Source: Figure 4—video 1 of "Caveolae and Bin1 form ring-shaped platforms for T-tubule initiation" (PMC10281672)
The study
The authors use fluorescence and electron microscopy on cultured human and mouse muscle cells to ask how T-tubules, the plasma membrane invaginations needed for excitation-contraction coupling, begin to form. They examine the part played by caveolae (small plasma membrane indentations) and by the membrane-bending protein Bin1.

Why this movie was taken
Most of the other images are of fixed cells, so living cells were filmed to follow Cav3 over time. It shows the surface of a human myotube stably expressing caveolin-3 tagged with GFP (Cav3-GFP, green), the muscle caveolin; brighter green means more tagged protein. No other treatment is stated. Myotubes were differentiated for 7 to 9 days and kept at 37 °C and 5% CO2. Single panel, spinning-disk confocal with a super-resolution module, 100x objective, one frame every 10 s. Scale bar 1 µm. No clock is printed; the total duration is not stated, and the file contains many repeated frames. The caption does not say whether this is the sequence in Figure 4A or 4B.

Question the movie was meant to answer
What forms do Cav3-GFP structures take at the surface of a living myotube, and how, if at all, do they change over time?

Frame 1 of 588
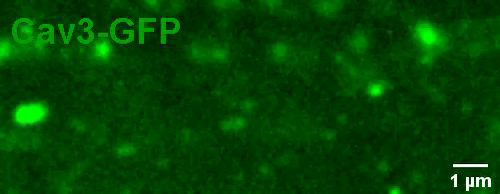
The surface membrane of a differentiated human myotube is holding Cav3 in a few dense clusters set among many weaker ones. Cav3 is the muscle caveolin: it inserts into the inner leaflet, oligomerises and, with cavin proteins, shapes caveolae, pits roughly 60 to 80 nm wide that can buffer membrane tension. In mature muscle, T-tubules carry the action potential inward to calcium-release sites on the sarcoplasmic reticulum. Earlier work places Cav3 on developing tubules and shows that Bin1, a BAR-domain protein, bends membrane into tubes. Bin1 is not labelled here, so the movie can only ask whether Cav3 assemblies stay put, grow, or change shape in a living cell.

At this moment Cav3-GFP forms scattered puncta a few tenths of a micrometre across, over a dim, diffuse signal that is probably dispersed Cav3 in the membrane plus out-of-focus light. The strongest assembly is an oval about 1 µm long, far too large for one caveola; it probably holds many clustered caveolae, although a Cav3-rich vesicle beneath the membrane is possible. Its signal is saturated, which would hide a ring or lumen. No clear ring or long tubule is evident, so any remodelling has yet to show itself.

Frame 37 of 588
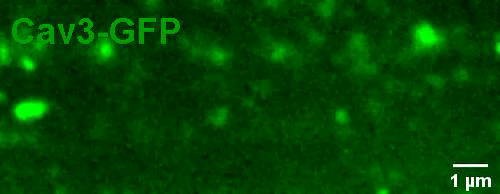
Cav3 in this membrane sorts into two populations, anchored and mobile. The 1 µm oval, the bright cluster on the opposite side and several dimmer clusters hold their places, varying only slightly in outline. Caveolae in other cells are similarly static, held by cavins, EHD2 and cortical actin, so these are probably anchored groups of caveolae.

Small puncta turn over around them. The bright punctum near the large cluster seems to shift by about a micrometre, then dims and is lost; another appears to travel a similar distance before staying close to one site. Gaps between views make these identities provisional. Detached caveolae or Cav3-carrying vesicles would explain such movement, and loss of signal could be fission, departure from focus or dispersal.

One weak central assembly briefly looks like several dots around a darker centre, about half a micrometre across, then becomes compact again. This could be a loose ring of caveolae, but it is close to the noise. No tubule has extended.

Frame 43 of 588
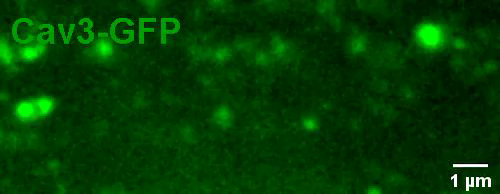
The largest Cav3 assembly now shows substructure: the 1 µm oval resolves into two touching lobes, each about half a micrometre across, with a dimmer seam between them. It is therefore probably not one uniform patch but two neighbouring groups of caveolae, or two rounded Cav3-coated membranes side by side. The lobes may have just separated or reoriented. However, the opposite bright cluster also looks rounder and more sharply defined, while the diffuse signal around it drops, so a small focus shift could have revealed a division that was already there. The overall length hardly changes, which argues against outgrowth of a tubule.

The mobile population persists. A small punctum right of centre disappears from its site and a similar one appears about 0.9 µm away, probably the same carrier or detached cluster moving. The weak central assembly stays put as a compact patch, so the loose ring suggested earlier gains no support here.

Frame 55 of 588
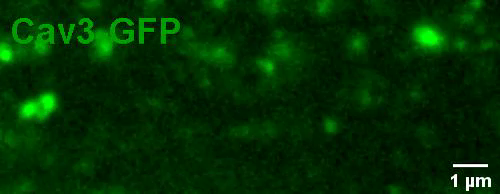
The largest Cav3 assembly is rearranging into a small arc. Its two lobes stay just under 0.6 µm apart while their axis tilts, and weaker Cav3 signal joins them along one side of a dimmer centre. Midway it looks almost like a closed ring, then more like an open curve. The diffuse signal around it falls by about another third, so a change of focus could be uncovering part of this shape; the tilt and the change from near-ring to curve are harder to explain that way. Caveolae or short Cav3-coated tubes arranged around a patch of membrane would fit, as would a few vesicles jostling together. The opposite cluster also changes, from round to obliquely elongated.

The weak central assembly broadens, briefly around a darker centre, then is lost from its site, leaving faint signal nearby. That revives the loose-ring idea I had discounted, but its loss coincides with the fall in diffuse signal, so departure from focus is as likely as dispersal. A small punctum creeps about 0.6 µm in successive steps, as a mobile carrier would.

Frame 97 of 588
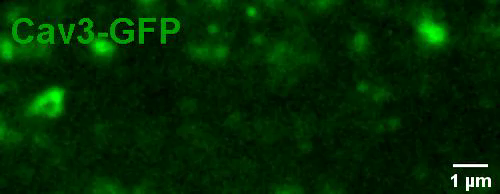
Cav3 in the largest assembly is now organised as a small ring. The curve seen earlier closes around a dim centre roughly a quarter of a micrometre across, and that centre persists through several successive views. The two lobes stay brightest at first, while Cav3 along the opposite side strengthens. Signal then spreads more evenly around the rim, and the far lobe narrows to a taper, giving a triangular outline. With little change in overall length, this looks like existing Cav3 rearranging more than large-scale recruitment. My "two groups side by side" reading now looks too simple.

Individual caveolae cannot be resolved here, but a rim this size could hold perhaps a couple of dozen. A Cav3-coated vesicle or a tube mouth cut in cross-section would look similar. A faint side extension appears once and vanishes, probably a passing carrier rather than a growing tubule.

The opposite cluster changes shape without opening, though saturation could hide a centre. The weak central assembly does not return as a compact structure, while small puncta keep turning over.

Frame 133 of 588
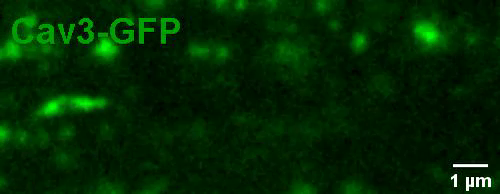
The largest Cav3 assembly abruptly changes from a ring into a tubule-like strand. Through most of the interval the ring persists around its dim centre, with Cav3 richest at one end; a bead at the tapered end appears once and is gone by the next view. The rim then looks thinner and perhaps partly open at that end. By the following view, the centre has gone and Cav3 lies along a slightly bent strand about 2 µm long, with two dense stretches joined by a weaker one.

One end stays near its old place while the other reaches about 1 µm farther. The ring's perimeter was also roughly 2 µm, so it probably opened and straightened rather than growing by recruitment. A ring merely tipped on edge would not be this long, and steady neighbouring clusters argue against a general focus shift. This favours a flexible, Cav3-coated tube or connected caveolae over a simple round vesicle. Rapid vesicle tubulation, or a hidden tube moving into focus, remains possible; membrane continuity and Bin1's role cannot be tested here.

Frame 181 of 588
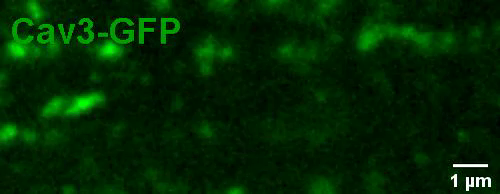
Cav3-coated membrane proves able to extend and then shorten again. The strand lengthens from about 2 to 3 µm in two views, with one end held in place, becoming thinner and more even. It stays long for one more view, is back near 2 µm in the next, then settles at about 1.7 to 1.9 µm as a thicker body with two dense lobes that part around a small dim gap in several views. The strand's summed Cav3 signal stays within about a tenth while its length changes by half, so existing Cav3 is being spread and regathered, probably along an elastic tube pulled by motors or cytoskeleton and then released. At 3 µm the strand exceeds the old ring's perimeter, so simple uncoiling, my earlier explanation, is not enough; the membrane must also stretch out, or Cav3-poor membrane must feed in.

The opposite cluster, which I called anchored, elongates and then abruptly becomes a dimmer, curved strand nearly 3 µm long, reaching the neighbouring punctum's site. Fusion or linkage with that punctum is possible but unproven. Tubule-like shape change is therefore not unique to one assembly.

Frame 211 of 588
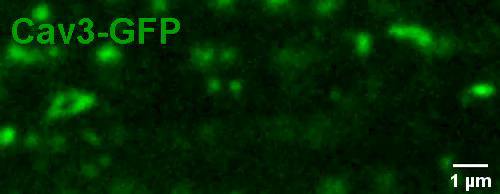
Cav3-coated membrane can return from a strand to a ring. The largest assembly shortens from about 1.8 to 1.4 µm as its two lobes open around a dim centre, and this form then lasts through every later view. The new ring is larger and more elongated than the first, so the same assembly probably alternates between open and collapsed or stretched forms; a flexible loop of caveolae-bearing membrane would explain this better than one-way tubule growth. A tube turning relative to the focal plane could contribute.

The opposite assembly abruptly gathers into a bright 1 µm body and leaves a separate punctum at its former end, then re-extends into a curved strand about 1.5 µm long. The link I suggested was therefore transient, or only overlap; fission is possible but unproven.

An intense, short Cav3 carrier appears below that strand and seems to move about 1 µm by the next view, probably by transport. Near the centre, one punctum becomes two, by splitting or a new arrival.

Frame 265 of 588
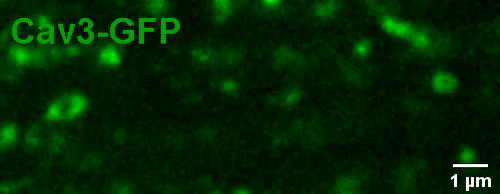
Cav3 rings prove able to stay open and also to move. The large ring keeps its dim centre throughout, then becomes slightly shorter and rounder, so its open form can be stable as well as transient.

The short carrier is replaced, well over a micrometre away, by a dimmer, rounder body about 0.7 µm wide, which steps back by about a micrometre, jitters, then drifts toward the strand. Its summed Cav3 signal matches that of the carrier in the view before, so it is probably the same object turned face-on or relaxed from a flattened form. Its centre looks dimmer than its rim in some views and filled in others. A small Cav3-coated vesicle or a detached ring of caveolae, tilting as it moves, would fit this better than an anchored patch.

The strand compacts to about 1 µm, abruptly extends to roughly 3 µm with a side branch at the neighbouring punctum, curves to meet it, then shortens, leaving the punctum in place. This second reach to the same site makes chance overlap less likely and suggests recurrent contact or a faint tether, though continuity is unproven. Near the centre, the paired puncta are one again, so a passing carrier is as plausible as splitting.

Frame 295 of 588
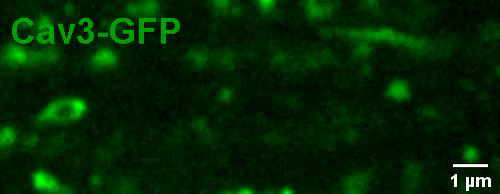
Cav3-coated membrane repeats its cycle of gathering and stretching, so the strand behaves like an elastic structure rather than a tubule growing steadily. It first shortens to a dense body just over 1 µm long, holds near that length, puts out a tapering tip, then within one view becomes a thin, dimmer strand about 3 µm long. Dimming with extension again fits redistribution of existing Cav3, probably under motor or cytoskeletal pull. The strand passes close to the neighbouring punctum, but contact remains unproven.

The mobile body jumps about 1 µm and loses its dim centre, becoming compact, elongated, then rounder. If it is the same object, its ring appearance depends on orientation or shape, as expected of a tumbling vesicle or flexible loop.

A new dense assembly appears abruptly near the large ring, probably arriving from outside the focal plane or field. It bends into a hook around a dimmer recess, shifts about 0.6 µm, then compacts. The large ring stays open, with one end tapering further.

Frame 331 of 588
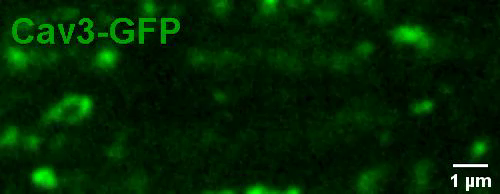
The stretched strand recoils toward one end, which suggests that end is held while the other is pulled and released. Within one view it drops from about 3 to under 2 µm and brightens: the end beyond the neighbouring punctum retracts by at least 1.1 µm, while the opposite end barely moves. It then gathers more slowly into a bent body about 1.3 µm long. Fast recoil followed by slow gathering fits a tensed Cav3-coated tube relaxing; the strand's summed Cav3 signal hardly changes during the recoil, so a tilt out of focus is a poorer explanation. The punctum stays put, which weakens the idea of a firm tether.

The large ring keeps its dim centre despite small changes in rim shape, so neighbouring Cav3 assemblies remodel independently. The mobile body moves about 0.6 µm and loses more than half its signal in one view, then alternates between round and elongated along different axes without reopening. A tumbling vesicle or short tube partly leaving focus would fit, as would one that has shed membrane. Below the ring, a small punctum wanders about 1 µm overall, probably a slowly transported carrier.

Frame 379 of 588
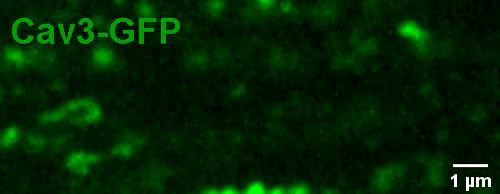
The large Cav3 ring now puts out a tail without collapsing, so one assembly can be ring and tubule at once. Its tapered end draws out over several views into a narrow arm, and total length rises from about 1.4 to 1.8 µm while the dim centre persists. By the last view the rim opposite the densest side has weakened, leaving more of a hook. A short Cav3-coated tube emerging from a ring of caveolae would fit, but so would a loop partly unwinding, since the rim thins as the arm strengthens.

Just below, the dense assembly holds its place, then loosens in two steps: it first spreads into a dimmer fan at its old site, and in the next view moves about 0.7 µm, irregular in outline, with a projection facing a neighbouring punctum that brightens and elongates. Opening up before moving would fit a compact Cav3-rich membrane being drawn out toward its neighbour. Transfer or brief contact is possible, but a gap remains.

The recoiled strand stays compact, densest at one end. The mobile body and then a nearby punctum vanish from their sites, probably leaving focus or being transported away.

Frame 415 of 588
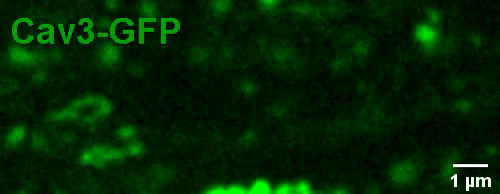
A second Cav3 assembly now forms a ring, and it also makes strand-like links, so ring and tubule forms are not peculiar to one structure. The irregular body below the large ring first reaches toward its neighbour through a thin bridge, then rounds up within one view into a ring about 0.6 µm across with a dim centre. The bridge disappears, reforms while the ring is still visible, weakens, and finally ring and bridge give way to a nearly continuous beaded strand about 1.8 µm long. This strengthens the contact I called only possible. A Cav3-coated tube joining two groups of caveolae would fit, although membrane continuity is unproven and the bridge could be dipping in and out of focus.

The large ring keeps both tail and dim centre. Its weakened rim fills in again, at least intermittently, so the hook did not mark lasting unwinding.

The recoiled strand rounds up further, while a small punctum appears beside it and remains close, probably a docked carrier or a short bud.

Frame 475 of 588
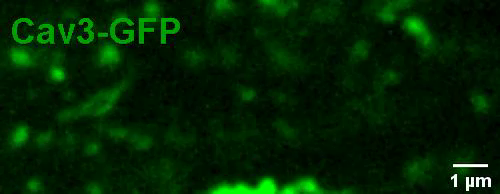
Cav3-coated membrane here pulls out tubes at both ends of one ring, and its links to neighbours prove reversible. The large ring keeps its tail and dim centre through most of the interval, then within one view a second arm extends from the rounded end. Total length rises from about 1.8 to 2.6 µm, the signal dims and the centre narrows to a slit, as if existing Cav3 were spread along a loop under tension. It stays stretched in the next two views, with a spindle-shaped middle.

Below it, the beaded strand rounds up, sends a thin bridge back to two stationary puncta and gathers beside them. It twice pushes a thin arm out beyond the puncta, the second time ending in a bead, then vanishes, leaving both puncta in place. This favours recurrent docking over lasting fusion. In the view where it disappears, a dumbbell-shaped strand about 2 µm long lies roughly 3 µm farther along the direction of that arm, carrying a comparable amount of Cav3, so it is probably the same body, detached and transported. Its brighter end sits at the site of another standing punctum, which remains when the strand is gone a view later, though a different tube crossing the focal plane cannot be excluded.

The recoiled strand alternates between compact and elongated forms; its small companion repeatedly merges and separates in outline, so contact there is probably transient too.

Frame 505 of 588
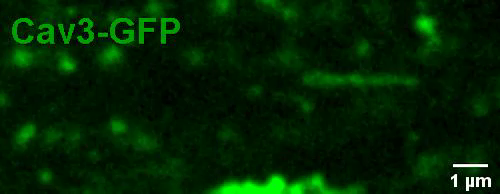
The largest Cav3 assembly lets go of its site and travels as a tubule, so it was not firmly anchored as I first proposed. The stretched ring recoils to about 2 µm, reopening its centre and gathering a dense Cav3 bead at one end. In the next view it becomes a thin strand about 4 µm long, its rear still at the old site while the front extends from the bead's side. The rear then releases, and the nearly 5 µm strand moves along its own axis, its rear advancing about 2 to 3 µm per view, or 0.2 to 0.3 µm per second, before it shortens to 3.3 µm.

Front pulling first and rear following suggests motor transport along a cytoskeletal track, probably microtubules. The summed Cav3 signal of the strand on arrival is within about a tenth of that of the ring before it left, and each view continues the last, so another tube replacing the ring is unlikely. This favours a mobile, Cav3-coated tubular carrier over a fixed surface invagination.

Below the old site, a faint strand about 2 µm long appears for one view, leaving only puncta. The opposite recoiled strand compacts to a dense head with a faint tail.

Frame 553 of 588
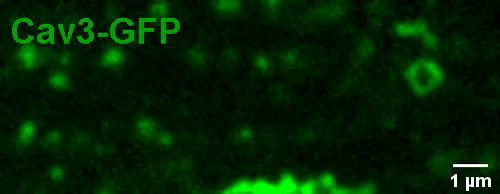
The travelling Cav3 tubule carries a ring at its rear and finally gathers into that ring, so the two forms interconvert within one mobile body. The 3.3 µm strand first recoils from the front to 2.2 µm, its rear opening into a loop with a straight tail. The front then pushes out again, stretching it to about 3 µm and flattening the loop, and in the next view both ends advance together by about 1.2 µm. Next the front slips back by about 0.4 µm while the rear catches up, reopening the loop behind a Cav3-dense leading bead. The tail shortens to a stub and disappears, leaving a closed ring about 1.1 µm across that stays nearly in place. Summed Cav3 changes little through all this.

This looks like a motor pulling a tube forward, slipping twice, then releasing it as the membrane behind catches up; kinesins can draw such tubes from vesicles along microtubules in a purified system (PMC4557341), though no motor is labelled here. A vesicle seen in section with a tube drawn from it would fit, so I earlier gave too little weight to a vesicle. A loop of tubule closing on itself, with a perimeter near 2.5 µm, also fits.

The opposite assembly abruptly extends a bar-like arm from its head. A gap still separates it from the ring.

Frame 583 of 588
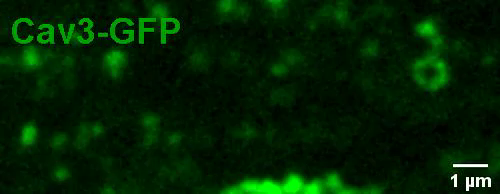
The Cav3 ring puts out and draws back a protrusion while a strand reaches it from its neighbour. In the very next view a rounded Cav3-dense bulge appears on one side of the ring while the rest of the rim dims to about half, and at the same moment a dim, curved strand spans the gap from the opposite assembly to that side of the rim. The bulge sharpens into a tip, then draws in over the following views, leaving an even, round ring about 1 µm across. The ring and bulge together hold no more Cav3 than the ring did before, which favours Cav3-coated membrane being pulled out of the rim and released over a carrier docking and adding its load.

Meanwhile the neighbour's bar-like arm shortens from about 1 µm to a compact head. The strand weakens in the middle views without quite disappearing, and in the last view it is stronger again, as a curved neck reaching the rim. That could be a tubule between two Cav3-rich membranes, coming and going or dipping out of focus, but continuity is unproven. The ring scarcely moves, so it may have become tethered. Rings and tubules here remain interchangeable states, with no steady one-way growth into a T-tubule.

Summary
Cav3, which shapes caveolae in muscle, here forms small puncta and larger assemblies that repeatedly change shape. The file holds 98 distinct views, each shown six times, so at 10 s per view the movie covers about 16 minutes.

The largest assembly began as a compact oval (frame 1), became a ring by frame 97, then a strand by 133. It stretched to about 3 µm and recoiled by 181, reopened by 211, and grew a tail by 379. Between 475 and 505 it left its site as a strand nearly 5 µm long, moving at 0.2 to 0.3 µm per second, and by 553 had regathered as a ring, linked at times to a neighbour by 583. That neighbour stretched and recoiled independently (181 to 331).

Assemblies dim on extension and brighten on recoil while their summed signal hardly changes, so existing Cav3 is spread along elastic membrane, probably pulled by motors or cytoskeleton. The slow overall dimming is probably bleaching; the early fall in diffuse signal (frames 37 to 55) may be a focus change. Small puncta turned over throughout. Because caveolae are unresolved, a ring could be clustered caveolae, a looped tube or a vesicle section.

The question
Cav3-GFP takes the form of puncta, compact clusters, rings about 0.6 to 1.4 µm across or long, strands, and rings with tails. Compact cluster becomes ring between frames 1 and 97, ring becomes strand by 133, and strand becomes ring by 211. Tail and ring coexist at 379 and 415; a round ring with a neck to its neighbour ends the movie at 583.

The movie answers the descriptive question clearly: these structures are dynamic, and rings and tubules interconvert. The companion Cav3-GFP movie likewise shows a ring with side arms and a neck to a smaller ring, so these forms are not peculiar to this field. It only partly bears on T-tubule formation: no tubule grew steadily, Bin1 was not labelled, and surface continuity was not tested. Identity across the fast move near 505 is inferred, but supported by matching Cav3 signal before and after.

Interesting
1. A ring-bearing assembly travels several micrometres as a strand, front leading (487 to 553). This could mean that some Cav3 rings are motor-driven carriers, not fixed invaginations. Sure of movement, fairly sure of identity, unsure of the motor. Test with faster volumetric imaging, microtubule labelling, nocodazole, and an extracellular membrane dye to show surface connection.

2. Neighbouring assemblies make repeated, reversible bridges (415, 457, 559, 583), and one body probably left its bridge partners and reappeared 3 µm away along the direction of its arm (463). These could be transient tubules exchanging Cav3, or mere proximity. Low to moderate confidence. Test by photobleaching or photoactivating one partner, with correlative electron microscopy for continuity.

3. A very bright, beaded Cav3 accumulation enters at the lower edge after 265, spans about 1.5 µm by 295, 3 µm by 415 and 4.4 µm by 583, and advances about half a micrometre inward while a standing punctum keeps its place, so the field itself is not drifting. It may be a large caveolar cluster, a Cav3-rich compartment or another cell's edge creeping in. Its presence is sure, its nature unknown. Test with a wider field, z-stacks, and cavin, Bin1 and endolysosomal markers.

